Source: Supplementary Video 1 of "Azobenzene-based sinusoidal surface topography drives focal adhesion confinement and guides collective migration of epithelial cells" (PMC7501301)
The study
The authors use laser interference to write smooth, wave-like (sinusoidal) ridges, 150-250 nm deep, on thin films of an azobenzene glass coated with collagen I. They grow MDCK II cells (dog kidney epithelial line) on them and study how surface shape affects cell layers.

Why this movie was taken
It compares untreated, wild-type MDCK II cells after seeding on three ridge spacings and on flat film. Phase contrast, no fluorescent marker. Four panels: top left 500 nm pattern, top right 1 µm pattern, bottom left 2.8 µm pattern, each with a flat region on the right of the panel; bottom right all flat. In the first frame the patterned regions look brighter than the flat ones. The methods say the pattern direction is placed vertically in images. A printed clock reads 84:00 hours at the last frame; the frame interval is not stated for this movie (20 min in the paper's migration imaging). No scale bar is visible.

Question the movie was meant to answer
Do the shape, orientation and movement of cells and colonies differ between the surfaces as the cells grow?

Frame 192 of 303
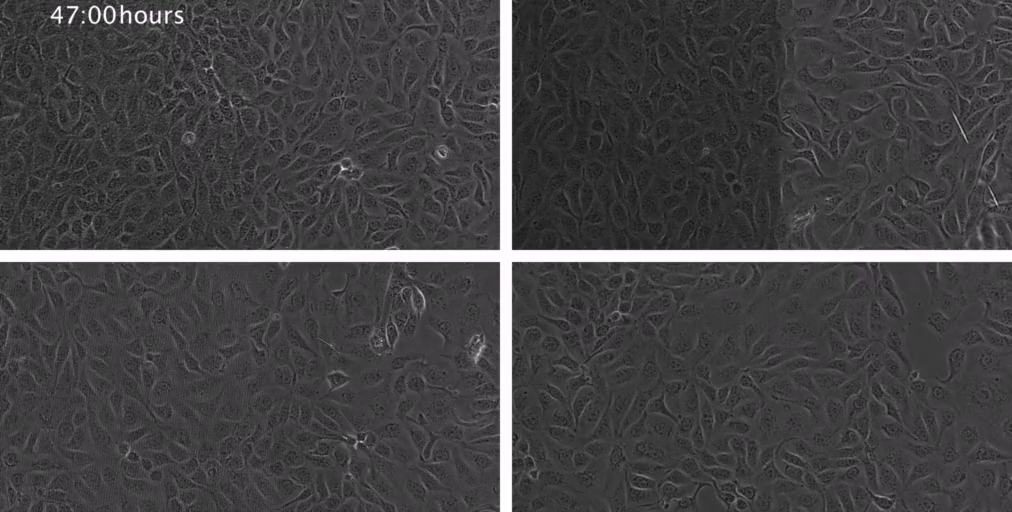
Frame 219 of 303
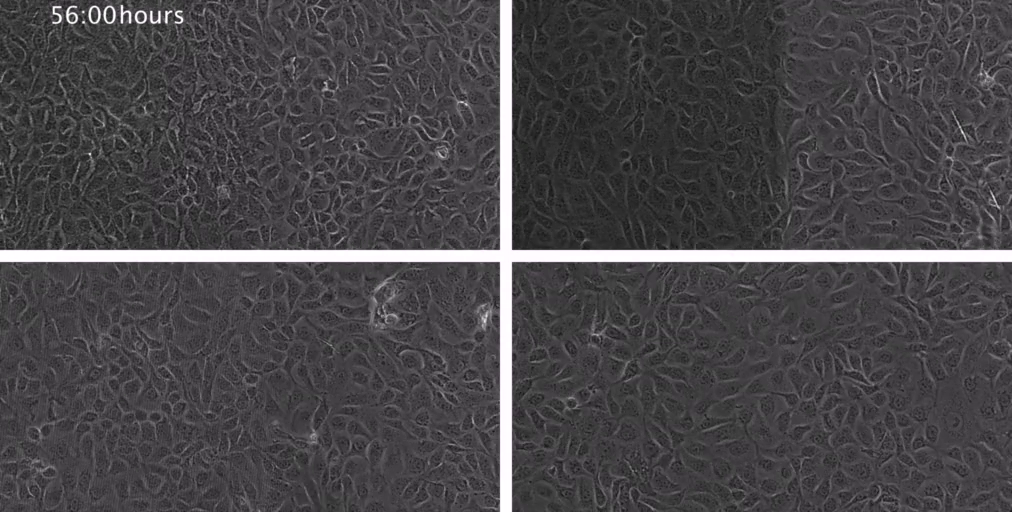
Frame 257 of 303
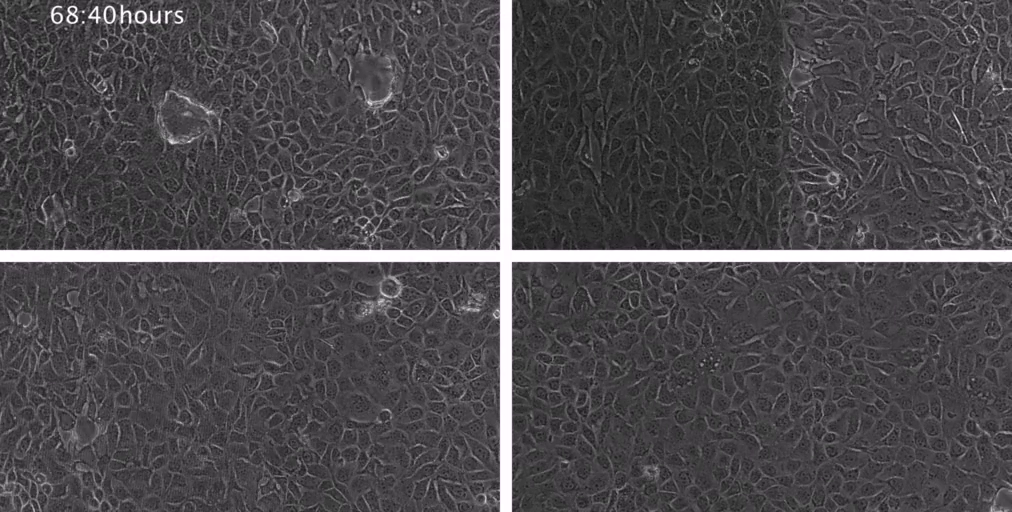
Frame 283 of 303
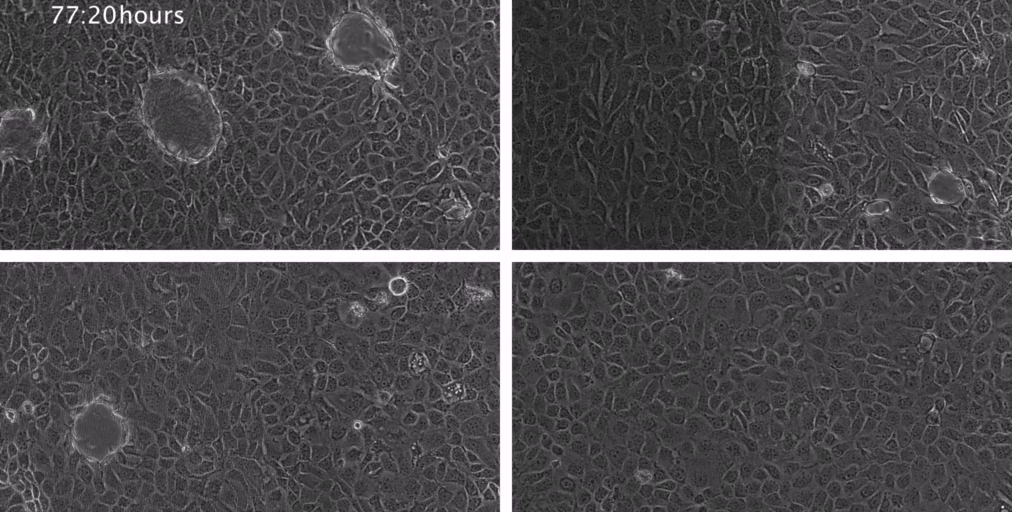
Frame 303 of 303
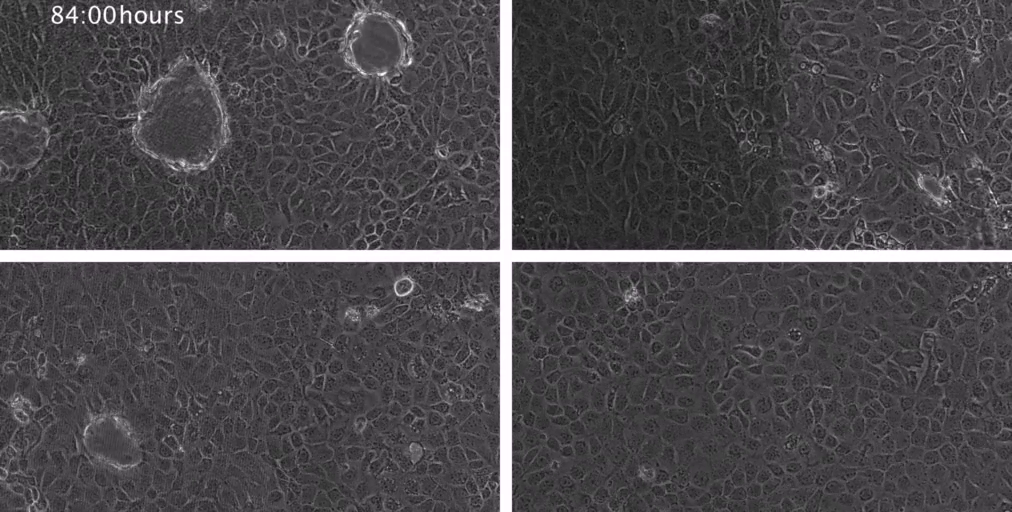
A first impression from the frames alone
One dome site collapses and refills repeatedly, with similar refill delays but lengthening open periods. Frames and notes: a clear rimmed area opens by 61:40, is lost by 62:20, reopens at the same place by 64:00, lasts to 68:40, is a puckered patch at 69:00, reopens by about 70:40 and then stays open to 84:00. The open periods are therefore under about 1 h, about 4 h 40 min and at least 13 h, while both collapsed periods are about 1 h 40 min. Established: MDCK sheets pump salt and water basally and can form domes. Inference: the similar refill delay may be set by pumping rate and resealing, while the longer open periods may reflect a maturing seal or a weakened, pre-detached patch of substrate. Return to one place suggests the site keeps a memory. There are only two collapses, so the pattern may be chance.

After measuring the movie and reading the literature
A cell blister collapses and refills in place
In a kidney-cell sheet, one fluid blister flattened within 20 minutes twice and regrew each time at the same spot over about two hours, and one other of eight blister sites followed clearly did so once, so no common schedule is shown.

What cannot be tested comes first: the movie has no side view, junction marker or pump inhibitor, so the cause of collapse and refilling is inferred. The proposed rules, a fixed refill delay and lengthening open periods, rest on three refills and one site with two collapses.

MDCK kidney cells pump salt and water beneath themselves, and a sealed sheet can lift into domes. On the 500 nm ridges one dome cycles: full footprint by 60:40, gone at 62:20, back at 64:00, a tight clump of cells at 69:00, then regrown and open to 84:00. Hand outlines give 1945 px falling to 250 in one frame, a later peak of 2660, and 577 one frame after the second collapse. Texture clearly supports the second collapse, but misses the first opening, and its first step stays within the control range. Registration shows no jump of relevant size. A tear is unlikely: the area is covered within 20 minutes and the sheet bunches without a gap, whereas mean cell flow in Fig 2d is below 10 µm/h.

The reported timings need correction. The first open period was at least 1 h 20 min. A small lumen was back 20 minutes after the second collapse, against 1 h after the first. Only recovery to half the earlier footprint is similar: 1 h 40 min and 2 h.

Of eight dome sites followed, two clearly collapsed and refilled. The second, on 2.8 µm ridges, collapsed at f263, returned at f267-269 and regained half its footprint in about 1 h 40 min to 2 h. One at the image edge is unclear. The other five speak against a common schedule: one flat dome stayed up from about f245 without a seen collapse, another stayed open for hours before shrinking slowly, and three were lost without clear refilling. The last opening was longer at both refilled sites, but the movie ends first and culture age rises with cycle number. Return to a site fits a fixed weak spot as well as memory. No clear dome was seen in 0 of 4 other movies, sampled sparsely.

The source passages, Fig 2 and the supplement text read do not mention domes; the Fig S4 images could not be viewed. The nearest opened paper already has MDCK domes with spontaneous volume fluctuations at low-adhesion spots, and another notes slow swelling and shrinking. What remains is a time course of three sudden collapses and refills: a clear but ordinary example. Following many domes in side view with a junction marker would test the refill-time idea.

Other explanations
1. Tear and closure of the sheet: for, the interior looks like bare substrate; against, covered in one frame, bunched sheet at f258, bright growing rims. About 6%.
2. Focus, drift or display artefact: against, steady registration and neighbouring cells sharp in the same frames. Under 2%.
3. Active contraction of dome cells as the trigger: for, bunched cells at f258, and gradual shrinkage of a 1 µm-panel flat-region dome at about f295-303; against, the 3 collapses are faster, and fluid must still leave. About 15%, since the leak itself is not seen.
4. Site memory versus a fixed local weakness: not separable. The small lumen at f259 may mean the dome never emptied fully, so that refill needs no memory.
5. Common refill delay set by pumping: half-area recovery 1 h 40 min and 2 h here, and about 1 h 40 min to 2 h at the 2.8 µm site (914 px at f261, 856 at f262, then 441 at f268, 762 at f269). Against: first-reappearance times differ threefold at the main site (1 h, 20 min); 3 events, hand outlines, 20-min sampling, footprint instead of volume.
6. Culture age or chance for longer opening. Against a rule of 'first short': the flat dome in the 500 nm panel opens at about f245 and was not seen collapsed to f303 in the frames sampled, although its outline changes abruptly near f258-260; the 1 µm-panel lower flat dome is open over 7 h on its first rise. Without refill: a dome at f245-246 collapses at f247 and does not clearly regrow by f264; in the 1 µm panel one near the boundary shrinks to a bright clump by about f275, and a small one seen at f283-286 is gone by f289.

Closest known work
Nearest opened: PMC10329037 (by keyword). Same: MDCK domes lift by pumping, at low-adhesion spots, with spontaneous volume fluctuations. Left as new here: only a time course of 3 sudden collapses and refills on ridged films; no new principle.
PMC10690596 (by keyword): untreated domes slowly swell and shrink, citing Latorre et al. 2018 and Ishida-Ishihara et al. 2020 (neither found by search nor opened, and they may already show collapse and refill). Differs: no sudden repeated collapse in the passage seen.
PMC6334947 (by keyword): human blastocysts contract and re-expand, repeated contractions going with fewer trophectoderm cells. Differs: tissue and scale.
PMC6773445 (abstract only): pressure feedback on lumen filling in zebrafish ear.
Older MDCK hemicyst time-lapse work is remembered as describing collapse and refilling; not found or opened, a lead only.

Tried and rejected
Automatic low-texture segmentation missed folded domes and locked onto neighbouring smooth cells; replaced by hand outlines. Fixed-disc texture failed for the first opening at the main site and was uninformative at the 2.8 µm and flat sites. A dome at the left image edge of the 500 nm panel shows a patch at f262, less at f264, bubbly cells at f266-268 and a dome from f270: possible cycle, cut by the edge, not counted as clear. A bright clump just below the main site at f228-231 may be an earlier small dome; not counted. Searches found no direct timing study.

